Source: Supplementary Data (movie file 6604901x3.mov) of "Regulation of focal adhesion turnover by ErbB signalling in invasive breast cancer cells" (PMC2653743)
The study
The authors ask whether signalling by the ErbB2 receptor affects focal adhesions, migration and invasion, and whether FAK and Src are involved. They use human breast cancer lines and mouse fibroblasts, and the anti-ErbB2 antibody Herceptin.

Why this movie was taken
To follow adhesions in live cells. BT20 human breast cancer cells, which have high endogenous ErbB2, stably express EYFP-paxillin (shown green), a marker of focal adhesions. Cells were plated on fibronectin and filmed in complete medium with control mouse IgG1 or 5 µg/ml Herceptin, by spinning disk confocal with a 100x objective. Capture was every 1 min for 2 h; the related figure shows 5 min steps. The file has 25 frames of a small cropped region, with no visible clock, scale bar or treatment label in the frames seen. It is unsure which treatment is shown, whether both are joined in sequence, and what the frame interval is.

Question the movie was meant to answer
How do the number, size, position and persistence of EYFP-paxillin adhesions behave over time under the filmed condition?

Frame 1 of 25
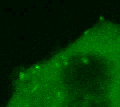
The subject is the margin of a BT20 breast cancer cell gripping fibronectin through integrins. On the inner side of those integrins, paxillin acts as a scaffold that brings in FAK, Src and other partners, linking the matrix to actin. Adhesions normally start as small spots near the edge. Some are lost within minutes, while others lengthen along actin bundles drawn by myosin II; in U2OS cells this growth needs actin flow more than high tension (PMC3726642). FAK–Src signalling is known from other work to drive their turnover (PMC2270904). Because ErbB2 can feed into FAK and Src, the experiment asks whether blocking it with Herceptin changes how many adhesions form, how large they grow and how long they last. Which treatment this cell received is not shown.

At the start, the cell holds much of its EYFP-paxillin in a diffuse cytoplasmic pool and concentrates only a little into adhesions. The clearest are compact clusters along the free edge, including two near the protruding corner and one at the tip of the bulge; a much fainter one sits on the bulge's near flank. Farther in lie a thin, elongated streak, probably an adhesion drawn out along a stress fibre, and several small spots. The large paxillin-poor area is probably the nucleus, and the spot within its outline may be an adhesion beneath it. One frame cannot tell growing adhesions from dissolving ones.

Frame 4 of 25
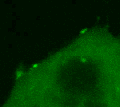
The cell is now remodelling its grip selectively, dismantling some adhesions while keeping or strengthening others. The small spots beside the nucleus fade into the cytoplasmic pool by the third frame and the inner streak dims more slowly, as expected if paxillin leaves disassembling adhesions. A slight focus change could contribute, though other adhesions stay sharp.

The bulge withdraws, especially on its far side, and leaves its tip adhesion beyond the main edge. That spot dims steadily, probably the end of a retraction fibre losing its attachment. On the bulge's near flank, a faint adhesion elongates along the margin and brightens most in the last step. Actomyosin pulling on the remaining anchors could recruit more paxillin there, but force is not measured here.

The two corner adhesions and the one near the nucleus persist. They keep nearly the same spacing while the edge retreats, so they look fixed to the fibronectin; their small common shift is probably stage drift. The nucleus starts to slide inward, bringing its edge close to the spot that lay within its outline. Because that spot stays with the other anchors rather than with the nucleus, it is probably an adhesion beneath it.

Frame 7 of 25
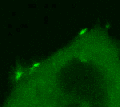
The cell is concentrating its grip at the margin while the inner attachment weakens. The outer corner adhesion brightens sharply by frame 5 and stays bright. Its neighbour lengthens more gradually, with a paxillin tail reaching inward by frame 7, and the bulge-flank adhesion also stays strong and elongated. Maturation under actomyosin pull would fit, with paxillin arriving faster than it leaves. The spot beside the nucleus, strong through frame 6, stands out only about half as clearly in frame 7. It may be disassembling, although the nucleus has also slid inward and left it against brighter cytoplasm.

The isolated tip adhesion is gone by frame 5, which supports the detachment suggested earlier. A small adhesion appears in that frame at the bulge's far corner and survives to frame 7, so the cell still makes attachments where it is withdrawing. The cytoplasm thins and retreats slightly behind the corner, leaving those adhesions on a thin fringe. On the far side of the nucleus, another small inner spot is brightest in frame 5 and then dims.

The inner streak is faintly visible again in frame 5, so its earlier fading may have been partly a focus effect.

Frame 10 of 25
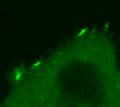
The cell is reinforcing its attachments along the whole margin while its body keeps pulling back. The far-corner adhesion, a faint spot at frame 7, brightens and elongates by frames 9–10, so it has progressed from a new contact to a growing one. The bulge-flank adhesion also lengthens, mostly toward the corner and the cell body. Growth in that direction would fit paxillin being added at the end pulled by actomyosin, though neither actin nor force is visible. Between these two, a faint patch appears at frame 8 and becomes a weak streak by frame 10, possibly another adhesion assembling.

The outer corner adhesion gains the most paxillin, brightening by about a fifth at frame 8 and holding that level, while the thin fringe around it changes shape; protrusion and withdrawal thus go on around an anchor that is getting stronger. Its neighbour loses much of its dim inward tail, but its bright part lengthens toward the bulge. It and the flank adhesion are therefore growing toward each other along the margin, as they might if one marginal actin bundle ran between them.

The thicker cytoplasm on the bulge's far side withdraws, and its margin thins, so these adhesions resist retraction without stopping it. Beside the nucleus, the old spot fades further but can still be made out.

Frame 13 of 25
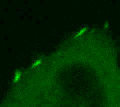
The cell now relies on a few long-lived anchors while the thin margin around them comes and goes. The bulge-flank adhesion keeps its outer end in place and extends a narrow taper along the margin toward the cell body. This continued inward growth supports paxillin being added at the actin-linked end, probably along a pulling stress fibre. A thin sheet of cytoplasm spreads beside this inner end in frame 11 and has mostly smoothed away by frame 13, leaving no lasting adhesion: a protrusion that failed to secure a grip.

At the corner, the fringe around the outer adhesion withdraws by frame 12, leaving the adhesion at the cell's edge. It is still bright and extends a little inward as its outer end recedes, so its net length hardly changes. Its neighbour's dim inward tail comes and goes, but its bright body keeps lengthening and is now about three times as long as at the start: this anchor is maturing too.

The far-corner adhesion stays short and dims slightly, so its earlier growth was not sustained. The weak streak beside the flank adhesion shrinks to a faint spot and has not matured. The old nuclear-side spot is lost by frame 11, and the nucleus lies farther from the margin, so the cell body shifts while its marginal anchors stay put.

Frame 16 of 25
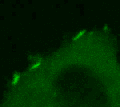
The cell is pushing a new protrusion past one of its established anchors. From frame 14, a thin sheet spreads outward beyond the inner corner adhesion, enlarging a faint fringe already present at frame 13. Actin polymerisation probably drives it, though actin is not labelled. A weak paxillin spur runs into the sheet from the adhesion's outer end, and a faint patch near the sheet's front in frames 15–16 may be a nascent contact. Neither has become a strong adhesion. The parent adhesion narrows again to a taper without changing length, so it keeps its grip while its paxillin is rearranged.

The outer corner adhesion persists but looks less compact by frame 16. The flank adhesion keeps its length and becomes more even in width, its taper filling in rather than extending: inward growth has slowed. The far-corner adhesion stays small and faint without a clear further change, since the diffuse pool dims about as much, probably by bleaching. The weak streak beside the flank adhesion only flickers. Long-lived anchors thus coexist with weak contacts that rarely mature.

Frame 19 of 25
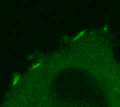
The cell is testing the fibronectin with short-lived protrusions, and this time one may have left a contact behind. The sheet beyond the inner corner adhesion is broad at frame 17, then thins. By frame 19 a small paxillin spot stands out near its former front, which supports the nascent contact suggested earlier, though it remains weak. A second thin sheet develops from frame 17 beside the flank adhesion's inner end and carries only a diffuse patch of paxillin.

The old anchors hold their positions while their paxillin is redistributed. The outer corner adhesion narrows into a wedge tapering inward, as if aligning with a pulling actin bundle, so its looser shape at frame 16 was not the start of disassembly. The inner corner adhesion looks dimmer only because it fades in step with the diffuse pool, probably by bleaching; relative to that pool it keeps its paxillin and its length. The far-corner adhesion is compact and distinctly brighter again by frame 19, against this general fading, so it is still recruiting paxillin. Cytoplasm behind it withdraws further, so it still resists retraction. On the far side of the nucleus a faint spot stands out again in frames 18–19, close to where one peaked at frame 5; the cell may be renewing an inner contact at the same site.

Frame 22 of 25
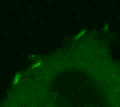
The cell is retracting its bulge around anchors that still hold, while its newer contacts mostly stay weak. Cytoplasm thins between the flank and far-corner adhesions, most clearly by frame 22, and the weak streak there fades. The flank adhesion keeps its outer end but dims by more than the diffuse pool in frames 20–21 and loses a little of its inner taper. It is probably shedding some paxillin, so its inward growth has stopped. The far-corner adhesion dims and stretches from frame 20; its earlier brightening was brief.

The sheet beside the flank adhesion gathers paxillin into a small spot at frame 20, then withdraws by frame 22 without leaving a stable contact. Beyond the inner corner adhesion, the candidate contact of frame 19 blurs at frame 20, then a spot sharpens slightly closer to the cell over frames 21–22. The shift is so small that one contact being remodelled and a second attempt beside it cannot be told apart.

The inner corner adhesion and its outer neighbour persist, holding their paxillin as the pool around them fades. The faint spot on the far side of the nucleus also persists, so the cell keeps at least one weak inner contact. Farther along the margin past the outer corner adhesion, a very faint concentration of paxillin can be made out from frame 20.

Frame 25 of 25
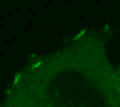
The cell ends the movie still withdrawing its bulge while making small new contacts elsewhere along its margin. On the far side the thick cytoplasm pulls back steadily, leaving the far-corner adhesion as a dim, compact spot on a thin remnant. It is no weaker relative to the fading diffuse pool than at frame 21, so it still holds its paxillin although the body behind it has gone.

The flank adhesion regains a little inward length by frames 24–25 and brightens against the pool, so its loss at frames 20–22 was brief. The inner corner adhesion narrows and tapers inward, and the outer one dims slightly by the last frame. The contact beyond the inner corner adhesion stays in place through frame 25 as its sheet spreads behind it, and it stands out a little more clearly: it has lasted, but remains small. The spot past the outer corner adhesion, barely visible at frame 20, becomes compact and distinct by frame 25, probably a nascent contact taking hold. The weak inner spot on the far side of the nucleus is still there.

Three anchors, both corner adhesions and the flank one, thus lasted the whole movie amid rapid turnover of weaker contacts. Without a known treatment, this cannot be credited to Herceptin or control.

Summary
A BT20 cell grips fibronectin through integrins, and paxillin on their inner side links matrix to actin and recruits FAK and Src. In this movie the cell moved from a scattered grip to a few strong anchors at its margin. The frame interval is unconfirmed; 25 frames at 5 min would span the stated 2 h, so the times in brackets are provisional.

By frame 4 (15 min) the inner streak and several small spots had faded or nearly so; the nuclear-side spot weakened from frame 7 (30 min) and was lost by frame 11 (50 min). The outer corner adhesion brightened by frame 5 (20 min) and again at frame 8 (35 min). The flank adhesion grew from a faint spot into a streak by about frame 14 (65 min), then roughly kept its length. The inner corner adhesion tripled in length by frame 13 (60 min), mostly toward the bulge, so these two grew toward each other along the margin. From frame 14 thin sheets spread past the anchors, leaving mostly weak contacts. Meanwhile the bulge retracted through frame 25 (120 min). Actomyosin pull probably shaped the lasting adhesions, but it was not measured.

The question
The movie answers this partly. Strong adhesions were few and became marginal: several inner spots in frame 1 gave way to three strong anchors by frame 13, all still present in frame 25. All three grew in length, mainly by frame 14, then held it. Apart from growth at their ends, they hardly moved while the bulge's cytoplasm retreated. Weaker contacts varied: some vanished within a few frames, one inner spot on the far side of the nucleus faded and came back at the same site (frames 3–10 and 17–25), and the far-corner adhesion lasted from frame 5 to 25, small and fluctuating. Thus persistence differed widely within one cell. If the interval is 5 min, the three anchors outlast the mean of about 55 min reported for elongated adhesions in U2OS cells (PMC3726642), a different line. Continuity suggests one sequence and probably one treatment, but without its identity or a comparison cell, the movie cannot show whether Herceptin or ErbB2 signalling affects turnover.

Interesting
The nucleus-like, paxillin-poor area slides inward from the margin and toward the corner side, by about a third of its width relative to the anchors (frames 1–25). It passes off a spot that stays fixed (frames 1–10), while the bulge withdraws and new contacts form near the corner. The cell may be repolarising. Confidence is high for the shift, low for its meaning. A DNA dye and whole-cell tracking would test it.

New sheets spread beside established anchors (frames 11, 14–19 and 23–25). Anchors may promote protrusion locally, perhaps through paxillin–GIT1–PIX activation of Rac, reported in other cells (PMC6930425). Confidence is low, as the sample is small. A Rac biosensor, or laser ablation of one anchor, would test it.

The diffuse EYFP-paxillin loses about 60% of its signal between frames 1 and 25, while the anchors become more prominent against it. The nuclear area dims roughly in step, so bleaching is the likeliest cause; cell thinning or a focal shift could contribute. Weak late dimming of an adhesion therefore does not by itself mean paxillin loss. Confidence is high for the dimming, moderate for the cause. A soluble volume marker, bleaching controls and FRAP on anchors and weak contacts would separate these.

